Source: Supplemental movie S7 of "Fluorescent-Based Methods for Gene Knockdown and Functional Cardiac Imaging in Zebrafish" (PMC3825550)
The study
The authors inject zebrafish embryos with a morpholino (MO) against cardiac troponin T (tnnt2a) or with a control MO that has no target in the genome. They co-inject a lissamine-labelled control MO to estimate how much MO each living embryo received, and they examine the heart.

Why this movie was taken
It is one of three control movies (S7 to S9) for a high-dose tnnt2a MO experiment. A living embryo of the poorly pigmented nacre line, injected at the 1–4-cell stage with 10 µM control MO, is filmed at 60 h post-fertilization. It is a single bright-field view on an inverted microscope, focused on the pericardial area. No fluorescent marker is shown; grey levels are transmitted light. The file has 115 frames of 692 by 520 pixels. No clock or scale bar is visible in the first and last frames; the paper gives about 20 frames per second for its fluorescence heart recordings, but the rate of this movie is not stated.

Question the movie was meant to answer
What do the shape and motion of the heart look like in an embryo given the control MO?

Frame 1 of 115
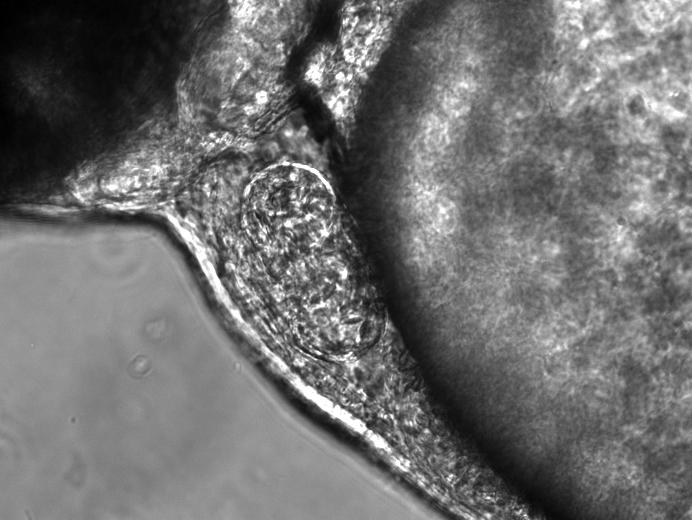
The heart of this 60-hour embryo sits in the pericardial cavity, wedged between the large yolk, the head with its dark, probably eye-containing mass, and the thin ventral body wall. At this age the zebrafish heart is a looped tube: venous blood enters the atrium from over the yolk, crosses the atrioventricular canal to the ventricle and leaves through the outflow tract. Pacemaker cells at the venous pole start each wave of depolarization; calcium then binds the troponin complex on the thin filaments, letting myosin pull on actin. Cardiac troponin T, encoded by tnnt2a, anchors that complex to tropomyosin, and from other work its loss leaves a silent heart and usually pericardial oedema. This embryo received a morpholino with no genomic target, so it tests whether injection alone disturbs heart form or beating.

Here the heart appears well formed and filled: a smooth, rounded wall encloses densely mottled contents, probably packed blood cells seen through the myocardium, and continues into a longer, broad body. I cannot yet assign the chambers securely. The body wall lies close to the heart without a swollen, clear space, arguing against marked oedema. One frame cannot show contraction or its phase.

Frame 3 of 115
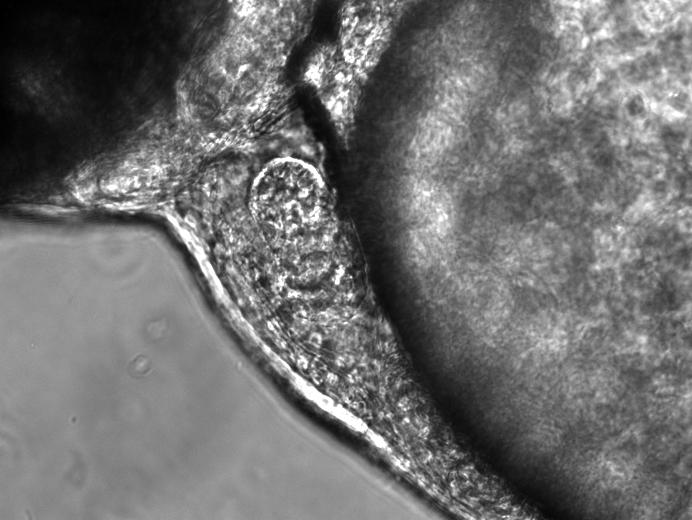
The heart muscle is contracting: over two frame intervals the heart draws in along its length and narrows, while the head, body wall and yolk edge hold still, so this is the heart's own movement and not a shift of the embryo. The rounded end farther from the head loses its clear outline and seems to pull back toward the dome by the second frame. The dome narrows too, most of it in the first interval and a little more in the second. Some of the lost outline could come from the wall leaving focus as it moves.

The cardiomyocytes are probably in systole, with calcium-bound troponin freeing actin for myosin so that the shrinking wall expels blood. The mottled contents rearrange, but I cannot follow single blood cells or flow direction, nor say which chamber leads. This visible shortening fits working thin filaments, as expected with a morpholino that spares tnnt2a; relaxation and rhythm are still to be seen.

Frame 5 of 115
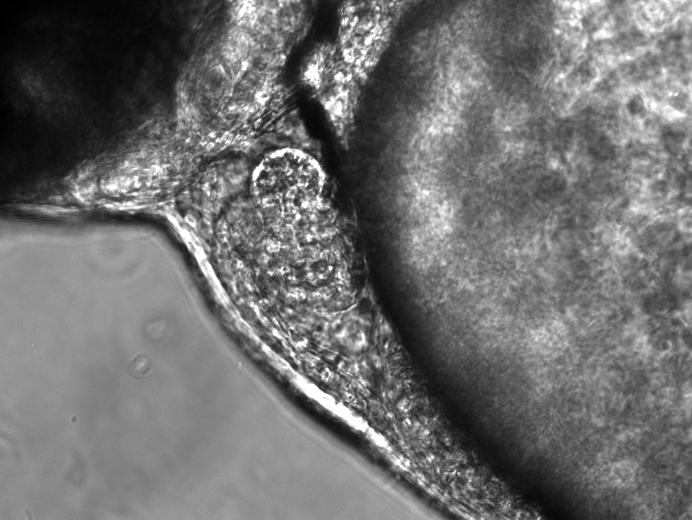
The part of the heart farther from the head is now relaxing and refilling. Its rounded end regains a thin, clear outline, first beside the yolk and then around more of the end, while its body broadens toward the ventral wall. Calcium is probably being pumped back into the sarcoplasmic reticulum and leaving troponin, so tropomyosin again blocks myosin and the slack wall is stretched by incoming blood.

The dome nearest the head does not widen with it; it shifts slightly headward and shortens to a cap above a waist. This unequal behaviour suggests two chambers out of phase, with the waist perhaps the atrioventricular canal, although overlapping chambers or a focus change could produce a similar outline. My earlier note treated the heart too much as one shrinking body; the lost outline probably belonged mainly to the chamber now refilling. Blood may be passing between the two, but I cannot trace its direction or name the chambers. Shortening followed by relaxation supports functioning troponin regulation; a regular rhythm still needs repeated cycles.

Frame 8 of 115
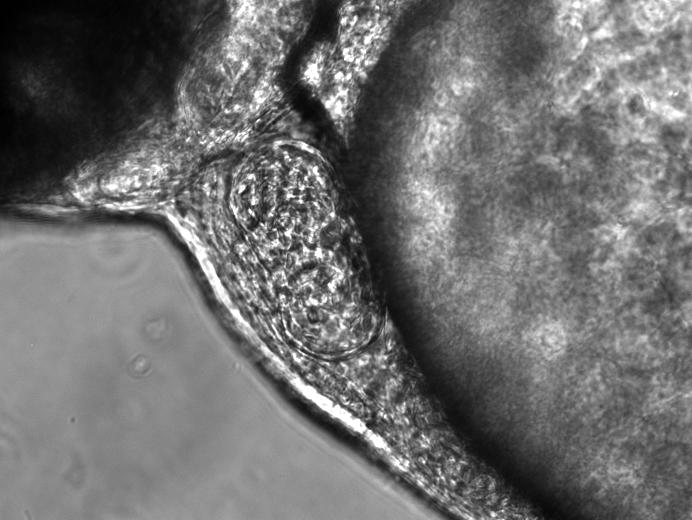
The chamber nearest the head now relaxes quickly and joins the farther part of the heart, which had already begun to refill. The cap above the waist widens into a broad, thin-walled dome mostly within one frame interval and is full by the next, then narrows slightly. This makes the small cap at frame 5 more likely that chamber near peak contraction, rather than merely failing to widen as I described it.

The farther chamber lengthens away from the head more gradually, and its rounded wall is sharply outlined by the end, so both regions now hold blood. The packed specks, probably blood cells, smear into short streaks midway and become rounder again in this frame, suggesting that rapid inflow or mixing is slowing as filling ends. Their net direction remains unclear.

The heart is long and filled again, but the dome is broader than in the opening frame, which had probably already caught it early in contraction. The beat is therefore nearly, not quite, complete. Recovery after strong shortening fits calcium-dependent switching by intact troponin; regularity needs more cycles.

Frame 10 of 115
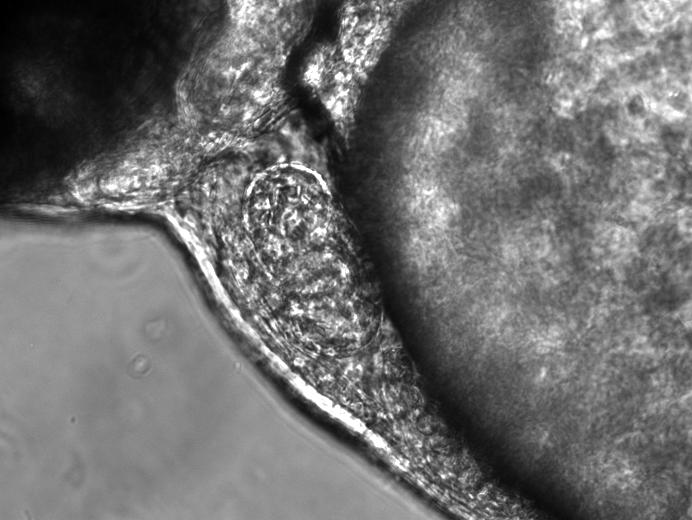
A second contraction is under way, led by the chamber nearest the head. Its dome narrows and its wall draws back from the head tissue in both frame intervals, while the head, yolk and body wall stay still. The slight narrowing I saw at the end of filling was therefore probably the start of this systole. Calcium is presumably binding troponin again and letting myosin shorten the wall.

The farther chamber lags: its rounded end stays filled and even moves out a little at first, then draws back slightly as its outline fades in this frame. The blood-filled interior there becomes streaky as the dome shrinks, so blood may be pushed from the near chamber into the far one. The far chamber could instead be tugging the dome toward itself, and without a traceable flow direction I still cannot name atrium and ventricle.

A renewed contraction soon after refilling supports repeated beating under the control morpholino, though two beats cannot establish regularity.

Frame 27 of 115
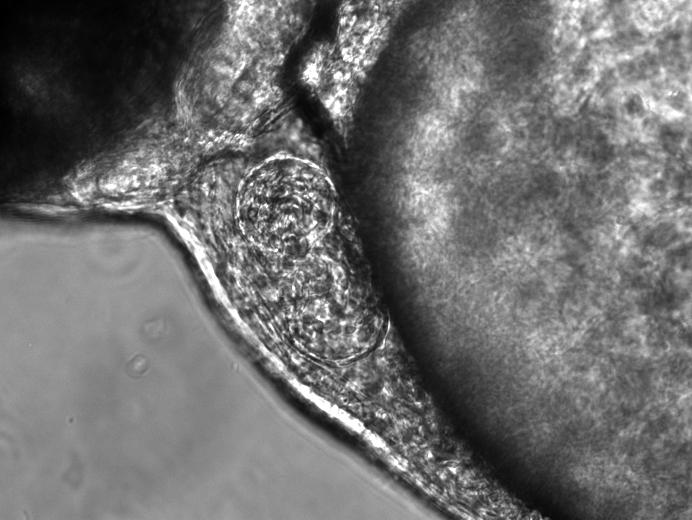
The heart has settled into a steady beat. A filled, elongated state with a slightly narrowed dome recurs about every nine frames, now as at frame 18, so pacemaker cells are probably firing evenly. At 20 frames per second, which is not stated for this movie, that would be roughly 130 beats per minute.

The near chamber shortens gradually to a tight cap over about five frames, then re-expands within two. The far end also withdraws early in this shrinkage, which weakens my frame 10 suggestion that the near chamber simply pushes blood into it. Instead, the middle broadens toward the ventral wall while the cap is smallest, perhaps taking up its blood. At full expansion, a notch divides two blood-filled lobes, strengthening the case for an atrioventricular constriction, though overlap still prevents naming the chambers.

Heart form is maintained and no oedema has appeared, as expected with troponin T spared.

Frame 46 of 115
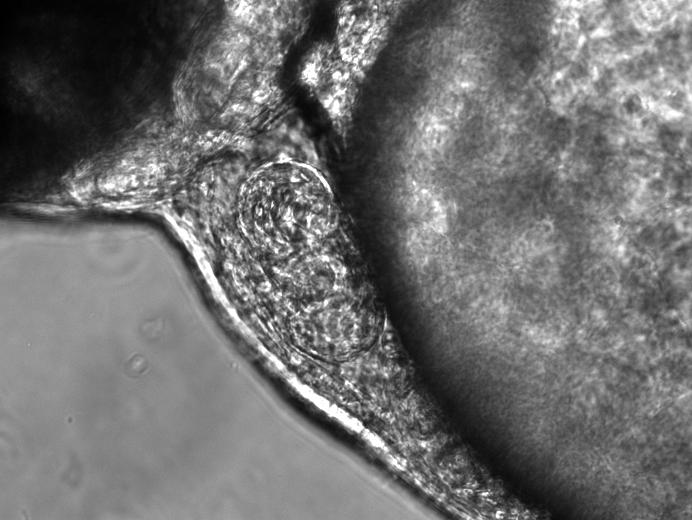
The heart keeps its beat and its form across this interval, so nothing suggests weakening, arrhythmia or fluid build-up around it. The filled, narrowing state now closely matches the one nine frames earlier. Compared with frame 27 the phase is only slightly later, so the period is about nine frames, perhaps a little more.

The two regions shorten in sequence. The dome is already narrowing while the far end still holds its full length; the far end then starts to draw back about one frame interval later, and its rounded outline disappears soon after. The dome does most of its tightening over about three intervals. A short lag like this fits conduction or blood passing from dome to far lobe, but a contraction wave within one chamber would look similar, and the sudden loss of outline is partly wall leaving focus. While the cap is tight, a thin outline bulges on the yolk side of the middle, so the widening I placed toward the ventral wall also involves the yolk side, perhaps through venous inflow.

At full expansion the far lobe contains separate oval bodies, strengthening the reading of blood cells. Sustained contraction and relaxation fit intact troponin T; chamber identity stays open.

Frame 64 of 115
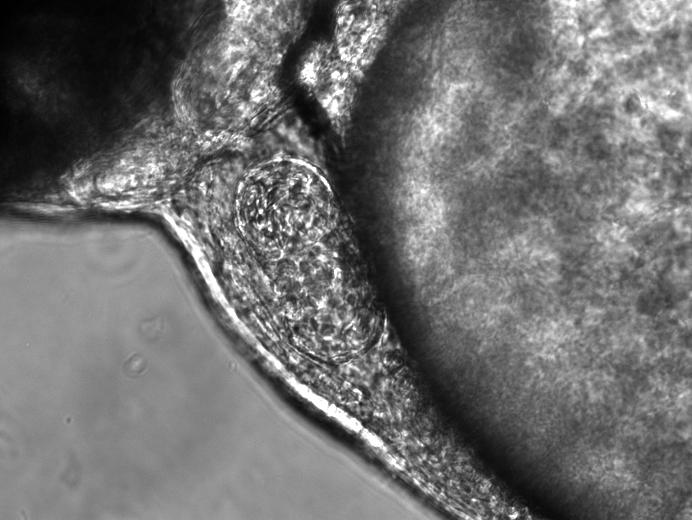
The heart repeats essentially the same stroke two beats later, with the pericardial cavity still narrow. Its filled state now is slightly less contracted than at frame 46, so the period is a little over nine frames, and the pacemaker is probably still firing evenly.

During contraction the far end fades within one frame interval, and a curved lower border then shows midway along the heart while the dome near the head tightens over about four. When refilling starts, the rounded lower border reappears while the dome is still a cap, leading it by no more than about one frame interval. Both ends are then broad again within two intervals, with streaked contents that probably mark fast inflow. Cell-sized round outlines appear once filling slows.

So short a lead is weak evidence for two chambers divided by the waist: both lobes could belong to one ventricle. The thin outline bulging on the yolk side during contraction could then be an atrium filling, but overlap and focus leave this unsettled. The repeatable shortening and refilling fit intact troponin T under the control morpholino.

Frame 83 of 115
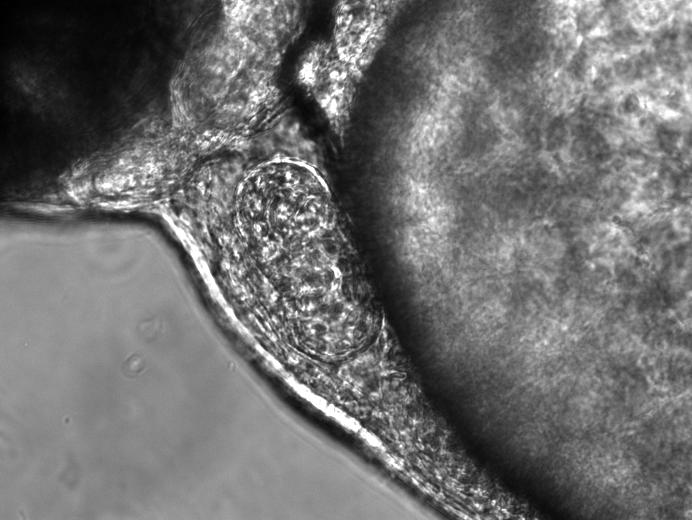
The heart completes two more beats without losing strength or shape, and the pericardial cavity stays narrow. Its filled, narrowing state resembles that at frame 64 but is caught slightly further into contraction, as expected if two beats of about 9.2 frames fall just short of the nineteen-frame gap. The pacemaker is therefore still keeping even time.

The refilling is again staggered. While the dome near the head is still a tight cap, a rounded border lower in the heart moves away from the head as that region fills; the dome then re-expands within one to one and a half frame intervals. This could mean two chambers relaxing at slightly different times, although one chamber overlying another, or a relaxation wave along one ventricle, could look similar. The dome starts narrowing while the far lobe is still full, so the order does not cleanly identify the atrium.

Streaked contents give way to cell-sized outlines in the far lobe, as blood inflow probably slows. Sustained, full strokes support intact troponin T under the control morpholino.

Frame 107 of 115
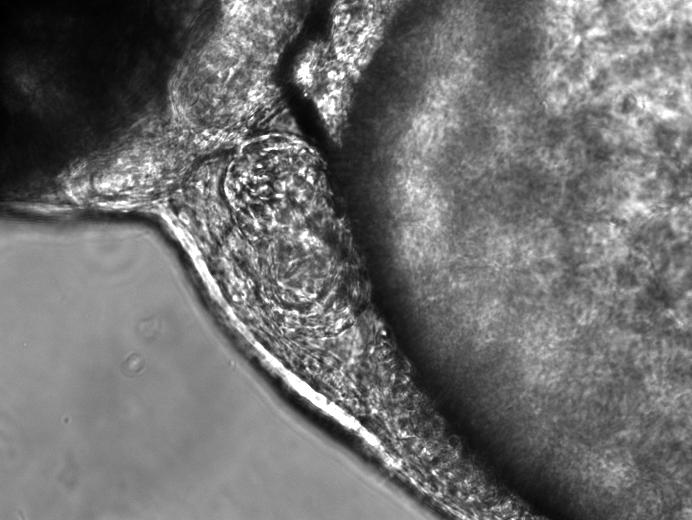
The heart goes through about two and a half more beats with its form and stroke intact. It is now caught in rapid refilling, almost exactly as nine frames earlier, as expected for a steady period of about nine frames, so the pacemaker is probably still firing evenly.

As the dome narrows, the far end stays full and shifts slightly away from the head before its outline fades. The dome then tightens to a cap over several frames and reopens within one interval, its contents streaking, as if pressurized blood enters a freshly relaxed chamber. While the cap is tight, ring-shaped cells lie beyond the shortened heart toward the ventral wall. A few are in different places from one frame to the next and are lost as the dome opens, as free erythrocytes would be; others against the body wall return to the same spots and are more likely cells of the wall itself. The free ones may be in an inflow chamber or vein, which would make the dome ventricular, but overlap and focus leave that a guess.

The narrow pericardial space and sustained shortening fit intact troponin T under the control morpholino.

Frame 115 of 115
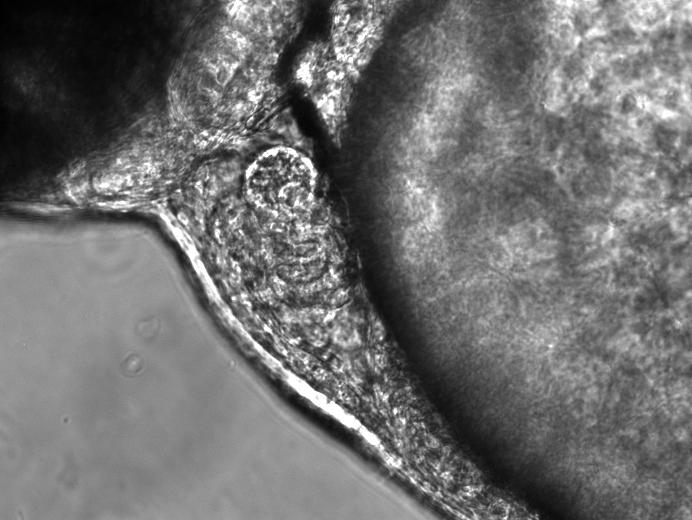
The heart completes its refilling and then contracts once more, ending the recording near peak shortening. The far lobe rounds out with a sharp outline just after the dome is full and stays filled while the dome begins to narrow; its end then fades within about one frame interval, and the dome tightens over several more into a small cap. The cap's rim becomes brighter and looks thicker, as expected when cardiomyocytes shorten and bunch into a smaller wall, though a change in focus could add to this.

The speckles inside the cap form nearly the same pattern as in earlier contractions, so they are probably the texture of the gathered heart wall and not leftover blood cells, whose positions would change. The filled dome, by contrast, shows a new pattern each beat, as circulating cells would. This chamber may therefore empty well, although blood out of focus could remain.

A few ring-shaped, probable blood cells appear beyond the shortened heart, but they are too sparse to name the chambers. A similar cap at frame 5 implies about twelve beats of slightly over nine frames each.

Throughout, this control heart keeps its form, strong rhythmic contraction and narrow pericardial space, consistent with functional troponin T and no obvious injection toxicity to the heart.

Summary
Pacemaker cells at the venous pole are known to start each beat. Calcium then binds troponin, anchored to tropomyosin by troponin T, and myosin shortens the wall. Here the heart is long and already beginning to contract at frame 1, shortens by frame 3, shows a small cap near the head at frame 5, and is full again by frame 8. This stroke repeats about twelve times with a steady period of 9.2 frames, to a similar cap at frame 115. If the unstated rate is 20 frames per second, the movie lasts under 6 s and the heart beats about 130 times per minute.

The dome near the head narrows by about two-fifths of its full width. It does most of this over two to three frames, creeps to its smallest over a few more, and reopens in one to one and a half. The far lobe is still lengthening when the dome starts to narrow and turns back about one frame later; on refilling it leads the dome by up to about one frame. The two regions may be separate chambers or parts of one ventricle, and which is atrium and which ventricle stays unresolved. Blood flow direction could not be traced. The embryo drifts slightly, but stroke and form persist.

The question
After control MO, the heart is an elongated, smooth-walled, blood-filled organ close to the body wall, with no marked pericardial oedema (frames 1, 8, 27, 83). It beats strongly and regularly, alternating between this filled form and a tight cap (frames 5 and 115). Two companion control hearts (S8, S9) also beat regularly in a narrow cavity, with periods of about 8.5 and 10.4 frames, whereas a tnnt2a morphant (S12) shows no visible heartbeat and a swollen, clear pericardial space. This agrees with the silent heart reported when tnnt2a is lost (PMC10801847). The movie answers clearly for overall motion and only partly for shape: overlap and focus prevent secure naming of chambers or assessment of looping and valves. Working contraction is consistent with intact troponin T, but the protein was not measured. Without an uninjected heart, a few embryos cannot exclude subtle injection effects.

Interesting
1. The dome tightens gradually but re-expands in about one-seventh of the cycle. Fast refilling could reflect rapid relaxation, elastic recoil or filling pressure from another chamber. I am confident of the asymmetry and unsure of its cause. High-speed imaging of labelled myocardium with a calcium reporter could separate these.

2. The far lobe starts to shorten about one frame after the dome, having first been extended a little further. This could be atrioventricular delay, with the dome pushing blood onward, or a contraction wave along one curved ventricle, part of which leaves focus. The order is fairly secure, the chamber reading is not; chamber-specific reporters with light-sheet imaging and voltage mapping would decide.

3. At peak shortening the speckles in the cap repeat almost identically from beat to beat, while those in the filled dome are new each time. The cap's speckles are therefore probably gathered heart wall, and the filled dome's probably moving blood cells, so the dome may empty well. I am fairly confident of the contrast, less so of complete emptying, because out-of-focus blood could hide. Tracking gata1-labelled erythrocytes against a labelled endocardium would measure ejection and flow direction, and would show whether the few free ring-shaped cells beyond the shortened heart wait in an inflow chamber or vein.

